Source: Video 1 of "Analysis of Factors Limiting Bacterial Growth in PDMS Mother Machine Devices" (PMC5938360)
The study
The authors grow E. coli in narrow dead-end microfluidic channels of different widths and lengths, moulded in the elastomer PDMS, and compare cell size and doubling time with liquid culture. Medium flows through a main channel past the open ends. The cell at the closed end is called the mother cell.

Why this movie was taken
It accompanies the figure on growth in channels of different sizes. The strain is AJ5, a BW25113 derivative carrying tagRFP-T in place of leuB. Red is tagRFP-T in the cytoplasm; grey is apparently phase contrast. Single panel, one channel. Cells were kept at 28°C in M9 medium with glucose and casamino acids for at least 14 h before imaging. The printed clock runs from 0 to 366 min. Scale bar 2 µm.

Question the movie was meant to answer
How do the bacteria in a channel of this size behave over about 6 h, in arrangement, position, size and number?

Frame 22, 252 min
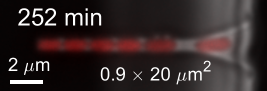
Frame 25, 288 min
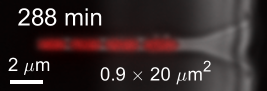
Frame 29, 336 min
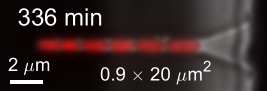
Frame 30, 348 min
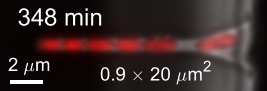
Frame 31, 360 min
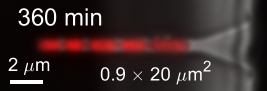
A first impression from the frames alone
Septation seems to start together along the file but finishes from the mouth inward, with the mother's taking about three times as long as before. In the frames, all four cells show a mid-cell tagRFP-T dip at 300 min, possibly fainter at 288. The third cell opens a clear gap by 312 min, the second by 324 and the mother only by 336. Her dip therefore lasts about 36 min before a gap, against about 12 min in earlier cycles (144 to 156, 192 to 204, 240 to 252 min). The notes describe division itself running inward. The frames suggest instead that the start was near-synchronous and that the speed of constriction differed. Inference: slower envelope synthesis at depth may stretch septum closure and not only delay its start, so the staggering may reflect closure rate rather than initiation timing.

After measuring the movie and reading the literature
Slow-growing end cell starts and finishes dividing late
In one slow cell cycle out of six, the bacterium at the closed end of the channel took about 1.7 times as long as before to pinch in two, but it also began pinching late, and the late start accounts for about half to two thirds of its delay.

Does the innermost bacterium of a dead-end channel divide late because it starts late or because it closes slowly? The reader proposed a shared start and slow closure at depth. As a rule this fails: among seven mother/sister pairs in two channels, the mother closed more slowly beyond measurement noise in one, and finished later in only four.

In that one pair the effect is there. I measured the mid-cell dip in tagRFP-T. At 300 min all four cells have one (0.05 in the mother, then 0.15, 0.22, 0.14), and in the three that stay it deepens in place into a septum. The mother's goes through 0.05, 0.11, 0.18, 0.37 and 0.44. Closing from 0.07 to 0.40 takes 37 min (30-45), against 18-26 min in all five earlier cycles. A blur model does not produce this.

Three details change. The slowdown is 1.6-1.8 fold, not three. The 'clear gap' at 312 min is an old cell boundary widened after the outermost cell left, whose own division is unseen. And the mother also starts late: 12 min (5-18) after her sister, with closure adding 10 (2-19). Compared with her own past, she waits about 28 min longer before constriction and takes 16 min longer over it, in a cycle of 96 instead of 48 min.

Is this a general stretching of the cycle? The evidence is split. In Video 2, later starts go with slower closure (Spearman 0.80, n=11; 0.69 with clock time removed). In the main movie they do not (0.09, n=12), although closure follows elongation doubling time (0.77), which in Video 2 it does not (0.43, p=0.19). Closure also lengthens with clock time in both, and the third cell, though elongating slowly, kept its normal timing. So the claim is limited to one mother cycle.

The paper plots mean mother size and doubling time against channel size and shows growth stalling under pressure, but does not time constriction. The nearest result, from the same laboratory, is a nearly constant constriction time, 40±15 and 47±14 min, at doubling times of 78 and 143 min, with a delayed start. That agrees that the start is the main variable; a longer closure during falling growth would be new but rests on one cycle and lies within their spread.

Seen: dips, lengths and times. Untested: nutrient shortage, load, septal synthesis. Many channels at 1-2 min intervals with a membrane dye and FtsN label are needed.

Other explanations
1. Reader's version: staggering is closure rate, not start. For: closure is longer by 10 min (2 to 19) than in the sister. Against: the start is later by 12 min (5 to 18), and 0 of 2 Video 2 pairs show slower closure at depth. About 0.1 as the sole cause.

2. Measurement artefact (interpolation, blur, 12-min frames). For: timing errors of several minutes; the start depends on a shallow threshold. Against: mother's 30-45 min range lies above all 5 earlier values; blur model negative. About 0.1.

3. Only the start varies, closure fixed. For: PMC9426451 finds nearly constant closure; main movie shows no start/closure correlation; cell 3 is not lengthened. Against: mother's last closure of 37 min. About 0.15; one cycle cannot exclude chance.

4. Drift with time in the column or recording. For: closure rises with clock time in both movies. Against: after removing clock time Video 2 still gives 0.69. Cannot be excluded in the main movie (partial -0.12).

5. Nutrient shortage or mechanical load at depth. Not measured; cells 2 and 3 also elongate slowly, so it is not confined to the deepest cell. Cannot tell.

6. A specific limit on septal envelope synthesis. No septal marker; untested.

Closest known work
Nearest: PMC9426451 (opened). Same laboratory, E. coli in mother machines at 28 C. Constriction 40±15 min at a doubling time of 78 min and 47±14 min at 143 min; start at 0.48 and 0.65 of the cycle. Same: slow growth mainly delays the start. Differs: two steady states in two media, hundreds of cells, FtsN marker. Left as new here: one mother cycle in which closure lengthened about 1.7-fold as growth fell in one medium; n = 1, not repeated by depth in Video 2. Their spread (SD about 15 min) is as large as this change.

PMC8418109 (opened by keyword): septum formation about 19 min whatever the width, at similar growth rates; osmotic shock changes constriction rate.

PMC5603902 (opened by keyword): suggests constriction dynamics differ between fast and slow growth.

PMC5938360 (source, opened): growth and size against channel size; no constriction timing.

PMC7576201 and PMC4388696: abstract openings only. Reshes 2008 and Coltharp 2016: seen only as citations.

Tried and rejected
- Reported in my first submission, now corrected: an earlier mother cycle of 36 min (tracking error; 48 min) and a main-movie start/closure correlation of 0.29 (now 0.09); the pooled value falls from 0.82 to 0.78 and mixes two channels.
- 'The whole column's cycle stretches': rejected, since cell 3 kept its cycle and closure times.
- 'Deeper cell closes more slowly' as a rule: rejected, 1 of 7 pairs.
- Correlating closure with total cycle time (0.91): dropped, because the total contains the closure.
- Cell-length blur as cause: rejected by forward model.
- Selection: of 15 automatically tracked cycles per movie, 12 (main) and 11 (Video 2) were kept by hand; dropped ones had link errors or a final dip inflated by an opened gap. Sister and successive cycles are not independent, so p values are only a guide.

